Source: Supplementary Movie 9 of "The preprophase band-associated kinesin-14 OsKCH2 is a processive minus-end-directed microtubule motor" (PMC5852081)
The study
The authors purify the rice (Oryza sativa) kinesin-14 OsKCH2 and shortened or altered versions of it, and use TIRF microscopy to test how they behave on microtubules in vitro. The motor domain lies between two predicted coiled-coil regions, CC1 (upstream) and CC2 (downstream).

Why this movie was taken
It is a single-molecule assay of GFP-OsKCH2(289-720), a truncated construct that keeps CC1 and the motor domain but lacks CC2. There are no cells. Green is the GFP-tagged motor, in solution at dilute concentration with 1 mM ATP and 25 mM KCl. Red is HiLyte 647-labelled, taxol-stabilised microtubules fixed to the coverslip; they are polarity-marked, prepared with a brighter plus end. The white arrowhead marks the plus end of the long microtubule. Single panel, colours overlaid. Recorded continuously with 200 ms exposure; the printed clock (min:sec) runs from 00:00 to 01:00 over 260 frames, about 0.23 s apart. Scale bar 5 µm.

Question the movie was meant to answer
How do individual motor molecules without CC2 behave on a single microtubule when ATP is present?

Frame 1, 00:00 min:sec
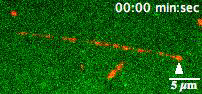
The system is a reconstituted motor and track: OsKCH2(289-720), a truncated rice kinesin-14, meeting a microtubule with ATP as fuel. Kinesin-14s couple ATP hydrolysis to a minus-end-directed stroke of the neck next to the motor domain. Many, such as fly Ncd, let go after about one stroke and transport only in teams. To travel alone, a dimer normally has to keep one head attached while the other steps. Here CC1 probably still pairs two motor domains, but CC2 is gone, so the assay asks whether a single molecule can walk, only diffuse along the lattice, or merely bind and release. The low salt should favour binding.

The long track, roughly 27 µm, carries its brighter plus end at the arrowhead, so minus-end-directed motion would run away from it. Taxol holds the lattice stable, and its patchy labelling gives fixed landmarks rather than motors.

At the start, most of the motor appears to be unbound: GFP signal forms a grainy haze, as expected when free molecules blur within a 200 ms exposure, and no distinct GFP spot stands out on the long microtubule. Brief or faint binding could be hidden in that noise, and one frame cannot reveal movement.

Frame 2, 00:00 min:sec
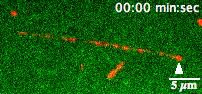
The motor has not visibly engaged the long microtubule over this interval, which lasts less than a second because the printed clock still reads 00:00. No distinct GFP spot persists on the lattice or at the plus end, and the GFP haze only reshuffles its grain, as expected from unbound molecules and camera noise. Small changes in brightness along the track, including near the plus end, are no larger than this flicker, so I would not count them as landings.

The microtubule keeps its position, confirming that it is held firmly to the glass and that any later displacement of a GFP spot can be read as motor movement. The absence of binding is weak evidence so far. At dilute motor concentration, landings on one track may be seconds apart, and a molecule that bound and released well within one 200 ms exposure would probably be too dim to see.

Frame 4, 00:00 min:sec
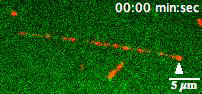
The motor still shows no lasting hold on the long microtubule. Over this further half-second or so, no GFP spot stays on the lattice from one exposure to the next, and the shorter microtubules nearby gain none either. A faint GFP brightening off the track lasts a single exposure. It could be a molecule grazing the glass or just noise, so I would not count it as binding.

The lack of landings does not yet separate rare encounters from short ones. In other kinesins, ATP turnover cycles each head between tightly and weakly attached states, and a dimer whose heads are both weakly attached tends to fall off. If this construct coordinates its heads poorly, its visits could be too brief to resolve. But with only about a second of recording, a processive motor might simply not have landed yet, so the effect of losing CC2 remains open.

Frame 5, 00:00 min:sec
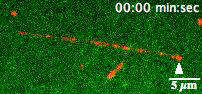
The motor has still made no clear attachment to the long microtubule, but one place now deserves watching. A faint, broad GFP brightening overlaps the lattice about 8.5 µm from the plus end in this exposure and in the one before it, at only a third or so of the brightness expected of a firmly held spot. It could be a molecule just arriving, or grain that happened to repeat. The plus end and the shorter microtubules gain no GFP spot, and the other brightenings beside the track last a single exposure.

The recording has covered only about 0.9 s, which limits what the near-silence means. With no secure landing on about 27 µm of track, visible binding is probably rarer than roughly 0.1 events per µm per second, a loose ceiling that a working single-molecule motor at dilute concentration could easily satisfy. The frames so far therefore cannot say whether losing CC2 weakens the motor's hold or its stepping.

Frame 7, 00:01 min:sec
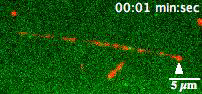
One motor is probably now holding the long microtubule. The GFP signal about 8.4 µm from the plus end has stayed within about 0.3 µm through four exposures, nearly a second, and has sharpened into a compact, brighter spot since 00:01, whereas the haze reshuffles each time. The sharpening fits a molecule that first touched the lattice loosely or partway through an exposure and then settled. Constant background at a sparsely labelled stretch could not brighten in this way, though debris could.

If this is a bound molecule, it is staying longer than a single brief collision, but its behaviour is unresolved. At 100 nm/s, a plausible kinesin-14 speed, it would move only about 0.1 µm in this time, close to the limit of what can be seen here, so stepping and stationary binding would look alike. A GFP brightening beside the far, minus-end part of the track is too weak to count as a landing.

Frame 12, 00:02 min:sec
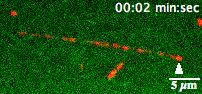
The candidate motor has probably left the microtubule. Its faint GFP signal, about 8 µm from the plus end, lasts one more exposure, then sinks into the haze and does not return by 00:02. This makes the constant-background explanation less likely, since background at that stretch should have persisted. If it was one molecule, it stayed roughly a second without resolvable movement. That would suit weakly attached heads detaching before many steps, but GFP bleaching would look the same, and a slow walk over so short a time could go unseen.

As it fades, GFP brightens for a single exposure about 3.5 µm from the plus end. This is unlikely to be the same molecule relocating: a jump of over 4 µm toward the plus end in about 0.23 s is far too fast for stepping or typical lattice diffusion. No other motor establishes a lasting hold, so one doubtful visit cannot define how the construct behaves without CC2.

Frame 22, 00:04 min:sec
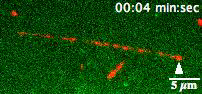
The motor gains no lasting hold on the long microtubule during these roughly two seconds. The closest to a landing is a GFP brightening about 10 µm from the plus end early in second 00:04; it is gone by the next exposure, so it could be a brief collision or noise. The lattice near the earlier candidate site stays empty, so nothing supports a slow walker there that had merely dimmed.

During 00:04, GFP brightens at two spots off the track, one beside the short microtubule. Both places had shown weaker signal in earlier exposures, so these are probably motors or debris stuck to the glass and flickering, not molecules on a lattice.

With only one probable landing on 27 µm in nearly 5 s, visible binding is somewhere near 0.01 per µm per second. Such rarity could reflect low motor concentration or weak capture, and says nothing yet about whether a bound molecule steps.

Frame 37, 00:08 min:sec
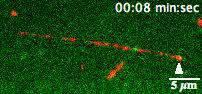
One OsKCH2(289-720) motor has now captured the long microtubule, giving the first convincing landing. Before it, the lattice was nearly empty: a weak GFP signal flickered for about three exposures near 00:05, roughly 25 µm from the plus end and at or just beside the track, where fainter signal had already recurred, so it may be motor stuck next to the microtubule. Then, midway through 00:07, a compact GFP spot appears within one exposure about 7.4 µm from the plus end and is still there at 00:08, far brighter than the haze. A molecule in solution would blur within one exposure, so this one is held at the lattice, probably through its motor domains, although nonspecific sticking beside the track could look the same.

Over the roughly one second it can be followed, the motor stays within about 0.1 µm of its landing site. Freely diffusing kinesins commonly wander a few hundred nanometres in that time, so this leans toward a firmer attachment. It does not rule out walking: at 100 nm/s, only about 0.1 µm would be covered. The decisive test is whether the spot now creeps toward the minus end, stays put or vanishes.

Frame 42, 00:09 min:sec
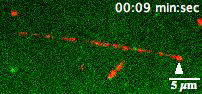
The captured OsKCH2(289-720) motor keeps its hold and shows, at most, a very small displacement toward the minus end. Its GFP spot is present in every exposure, bringing the visit to about 2.2 s, and its centre shifts from about 7.35 to 7.5 µm from the plus end, while the microtubule's own landmarks stay still. A shift of roughly 0.15 µm, about 70 nm/s, has the direction expected of a kinesin-14 stroke and would fit a short series of steps. Slow one-dimensional diffusion could also produce it in a single molecule, so one visit cannot decide. Fast free diffusion looks unlikely, because such a molecule should have wandered off. The spot varies in brightness, which noise or bleaching of one GFP of a dimer could explain.

The microtubule's plus tip carries extra GFP signal for about two exposures during 00:08 and then loses it, suggesting a second, briefer contact.

A GFP particle of similar brightness also settles on bare glass about 6 µm from the minus end, around 00:09, and stays put. Motor can therefore probably stick nonspecifically, so a steady spot alone does not prove grip through the motor domains.

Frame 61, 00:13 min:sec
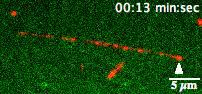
The captured OsKCH2(289-720) motor has lost its hold after travelling almost nowhere. Its GFP spot about 7.5 µm from the plus end fades late in 00:09 and is gone by 00:10, ending a visit of roughly 2.5 s with no displacement beyond the earlier 0.15 µm or so. Detachment or GFP bleaching could end it.

At that moment a fainter GFP signal marks the lattice about 21 µm from the plus end. This is almost certainly another molecule, since covering more than 13 µm in under a second is far too fast for a kinesin. That contact is gone by late 00:10. Another at 00:12, about 5 µm from the plus end, and a weak one near 20 µm at 00:13 are equally fleeting. A GFP spot also overlaps the small fragment beyond the minus end for about a second at 00:12 and 00:13, then disappears.

The repeated pattern is probably short, independent binding without a sustained run. However, the bright particle on bare glass also stays only about 2.5 s and is gone by the end of 00:11, so nonspecific sticking is transient too, and a short dwell alone cannot prove specific motor binding.

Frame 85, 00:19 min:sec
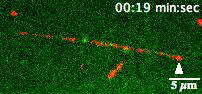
Several OsKCH2(289-720) motors now hold the long microtubule at once, after one of the longer stays so far. From 00:15 to 00:16 a GFP spot sits about 13.3 µm from the plus end for two exposures, then about 12.7 µm for two more. That jump is toward the plus end, so it is either lattice diffusion or two landings, not a stroke. As it fades, another motor binds about 17.2 µm out and stays for roughly 3 s, until 00:18, with no drift beyond about 0.1 µm. At 60 to 110 nm/s, the typical speed of CC2-containing motors in the paper's Movie 3, it should have moved 0.2 to 0.3 µm, so this visit argues against steady walking.

By 00:19 two compact spots mark the track about 11.5 and 16 µm from the plus end, with a third, doubtful signal near 9 µm. The 16 µm spot lies more than 1 µm toward the plus end of the motor lost less than a second before, so it is probably a new landing. Because the spots coexist, they must be separate molecules, and their clustering in time probably reflects chance, though cooperative capture cannot be excluded. Counting these arrivals, landing runs near 0.02 per µm per second.

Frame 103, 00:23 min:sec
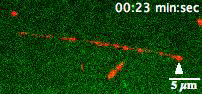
The motors seen holding the long microtubule let go without a visible run, so these visits look like binding and release rather than transport. By 00:20 the GFP spot 11.5 µm from the plus end and the doubtful one near 9 µm are gone. Late in 00:19 two further contacts appear, one about 3 µm from the plus end lasting two exposures and one close to the minus end lasting up to about a second. Neither can be a motor that walked there, since no spot crosses the lattice between. Near 16 µm, GFP drops into the haze, then a weak point returns within about 0.2 µm late in 00:20 and is gone in 00:21. That could be one flickering molecule or a second landing. The upper end of the short microtubule also holds a spot for about three exposures at 00:20.

At 00:22 a broader GFP patch covers the lattice about 11 µm out and spreads beside it for one exposure, shortly after a flash beside the track. It is probably a loosely tethered or colliding motor, possibly a small cluster. GFP also marks the small fragment below the track for nearly a second in 00:22.

Short visits without travel would fit heads that rarely coordinate, but whether losing CC2 causes this needs a longer construct for comparison.

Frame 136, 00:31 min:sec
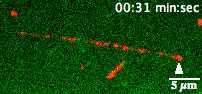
OsKCH2(289-720) continues to make separate, short-lived contacts with the long microtubule, and none becomes a visible run. The lattice looks empty through most of these eight seconds. A small GFP point overlaps it about 10 µm from the plus end at 00:28 and lasts only two exposures, about half a second, after a weaker, doubtful signal nearer the plus end. By 00:31 another motor may have landed about 17 µm out, where nothing was bound in the exposure before. If the first molecule had walked there, it would have needed more than 2 µm/s, far above typical kinesin-14 speeds, so two independent landings are more likely.

A diffuse GFP patch lies beside the new spot, off the lattice, so glass-bound or passing motor may contribute here. GFP also recurs at one place below the short microtubule, supporting a sticky site on the glass. The newest molecule's stepping is untested, because it has been seen in a single exposure.

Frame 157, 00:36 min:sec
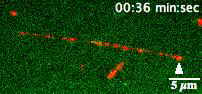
OsKCH2(289-720) motors keep visiting the microtubules without a sustained run. The GFP spot about 17 µm from the plus end does not outlast its single exposure. Late in 00:31 a contact appears about 3.2 µm from the plus end and over roughly a second shifts to about 3.9 µm. That is toward the minus end, but near 0.7 µm/s, several times faster than CC2-containing motors typically run in the paper's Movie 3, so a diffusive slide or two neighbouring landings are likelier than stepping. A motor holds the lower end of the short microtubule for over a second at the same time.

At 00:34 GFP marks the minus tip of the long microtubule and is gone within about a second. No spot was seen approaching, so this was probably a direct landing. Processive minus-end motors that linger at the end can accumulate there; this motor shows no such build-up.

From 00:35 two GFP spots sit side by side, about 14.3 and 13.3 µm from the plus end. They coexist in several exposures about 1 µm apart, so they are most likely two molecules that landed close together, rather than one spreading along the lattice.

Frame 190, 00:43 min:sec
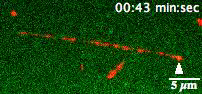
OsKCH2(289-720) motors leave the crowded stretch about 14 µm from the plus end, and another then holds the lattice nearby without a visible run. The spot at 14.3 µm goes first, just after 00:36, while its neighbour stays near 13.3 µm; at 00:37 GFP also returns at about 13.9 µm, so short-range diffusion or fresh landings are both possible. All of this fades by about 00:38, when GFP appears about 15.5 µm out. Getting there from 13.9 µm would mean covering about 1.6 µm in a quarter of a second, so a new landing is much likelier than stepping or a lattice slide.

This signal recurs at nearly the same place until 00:42 or 00:43, then is gone. If it was one molecule, it stayed about 5 s; CC2-containing motors in the paper's Movie 3, typically moving 60 to 110 nm/s, would cover 0.3 to 0.5 µm in that time, whereas this one shifts by little more than 0.1 µm on average. That weighs against sustained stepping, but repeated landings could mimic one stay.

Several contacts have now appeared 15 to 17 µm out, where sparse microtubule label may simply make motor easier to see.

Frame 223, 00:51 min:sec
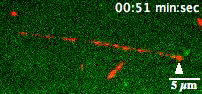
A motor probably keeps a long, faint hold near the plus end while others bind and leave, and still none makes a clear run. From 00:44, a weak GFP signal sits on the lattice about 1 µm from the plus end and recurs until 00:51. If it is one molecule, this is the longest stay yet, some 7 s, with any net shift only a few tenths of a micrometre and barely above the scatter. Repeated binding at one site could mimic it.

By 00:45 a compact, bright GFP spot marks the lattice about 6.7 µm from the plus end for two exposures, about half a second. At 00:50 a spot about 9 µm out lasts a single exposure, and another about 4 µm out lasts two. No motor shows on the intervening lattice between 00:46 and 00:49, so these are separate landings, too short for steps to be resolved.

The GFP signal just beyond the plus tip at 00:51 sits about 1 µm off the lattice and had appeared there more weakly at 00:44 and 00:48. It is probably motor on a sticky patch of glass. It lies about 2 µm from the signal on the lattice, so the two should not be confused.

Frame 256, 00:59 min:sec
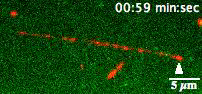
OsKCH2(289-720) makes several clear but brief attachments over these eight seconds, including one of the brightest of the movie, and none moves along the lattice. One motor grips the middle of the short microtubule for about a second from late 00:51. On the long microtubule a spot appears about 13 µm from the plus end at 00:52, another close to the minus end at 00:53, and each goes within a second. At 00:54 a strong GFP spot forms about 7.2 µm from the plus end, stays for two or three exposures and vanishes. Its brightness may mean a dimer with both GFPs shining or a small cluster. The faint, long-lived signal about 1 µm from the plus end is lost at about 00:53, after some 9 s.

Motor also sits on glass: a GFP point recurs almost 2 µm beyond the plus tip from 00:55 to 00:59, slightly displaced from the 00:51 patch.

Across nearly a minute, roughly 20 contacts stand out on this track, about 0.01 per µm per second, most lasting a second or less. Without CC2, the construct therefore seems to bind and release before sustained stepping, but comparison with a CC2-containing motor is needed to assign the cause.

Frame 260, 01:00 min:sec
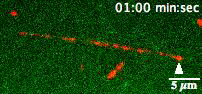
OsKCH2(289-720) ends the recording as it began, mostly unbound, with no molecule visibly held or moving on the long microtubule during this last second or less. A weak GFP signal about 2 µm from the plus end at 00:59 is missing in the next exposure, so it does not count as a landing. Other brightenings off the track last one exposure, as expected from motors briefly touching the glass.

The signal on the glass beyond the plus tip persists for most of the interval, then fades close to the haze by 01:00. Release or bleaching could explain this, and it again shows that lasting GFP signal need not mean microtubule binding.

Over the whole minute, this construct made rare, mostly brief contacts. The few that lasted longer ended close to where they began, with no sustained minus-end-directed run. Probably its two heads cannot keep the motor attached through repeated ATP cycles without CC2, but very short runs, like the possible 0.15 µm creep of the first clear visitor, cannot be told from diffusion, and this movie alone cannot establish CC2's role.

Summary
OsKCH2(289-720) carries one motor domain per chain. CC1 probably pairs two chains, so a molecule could walk only if one head stayed attached to the microtubule while the other stepped. For most of the minute the motor is unbound, and its GFP is a blurred haze over a stable lattice. A probable first contact sits about 8.4 µm from the plus end at 00:00–00:01. The first convincing landing, about 7.4 µm out, lasts roughly 2.5 s from 00:07 and shifts only about 0.15 µm. Another motor holds 17 µm out for about 3 s (00:16–00:18), and two or three bind together at 00:19. Later come a brief stop at the minus tip (00:34), two neighbouring motors near 14 µm (00:35–00:36), a possible 5 s stay at 15.5 µm (00:38–00:43), a faint signal 1 µm from the plus end for some 9 s (00:44–00:53) and a bright, half-second landing 7.2 µm out at 00:54. Roughly 20 contacts stand out, about 0.01 per µm per second. Most last a second or less, none becomes a sustained run, and motor does not accumulate at either end.

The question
Largely answered for behaviour, not for cause. With 1 mM ATP, single OsKCH2(289-720) molecules land, stay near the landing site and disappear. The stays at 00:07–00:09, 00:16–00:18 and 00:38–00:43 show this best, and the turnover after 00:19 agrees. In the paper's Movie 3, CC2-containing OsKCH2(289-767) runs toward the minus end, mostly at 60–110 nm/s, for about 5–20 µm over roughly half a minute to three minutes; nothing like that happens here. The truncated protein is not dead, since in Movie 8 surfaces coated with it glide microtubules plus end leading at roughly 20–30 nm/s. Together these fit a motor that works in teams but is nonprocessive alone. A tail-less fungal kinesin-14, KlpA, likewise glides microtubules but only diffuses as single molecules (PMC5216134). However, signals here are weak, GFP bleaching can mimic release, and runs below about 0.2 µm would be missed. This movie alone cannot show that losing CC2 is the cause.

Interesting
First, the clear visitor at 00:07–00:09 creeps about 0.15 µm toward the minus end at roughly 70 nm/s, close to the speed of the CC2-containing motor, while microtubule landmarks stay still. It may have taken a few steps before release, although slow diffusion fits too. Confidence is low, because it is one molecule. Averaging the displacement of many visits, in ATP and in ADP, would show whether the bias is real.

Second, stays of about 3, 5 and perhaps 9 s are far longer than most contacts, so some molecules may enter a tightly bound state, perhaps with an inactive head. Confidence is low to moderate, because repeated landings could mimic one stay and motor also sticks to glass for seconds. Dwell-time distributions across ATP concentrations and bleaching-step counts would help.

Third, several contacts fall 15–17 µm from the plus end. Lattice defects could capture motors, but sparse microtubule label there also makes GFP easier to see. Confidence is low. Landing maps on many uniformly labelled microtubules, with and without induced defects, would separate these.

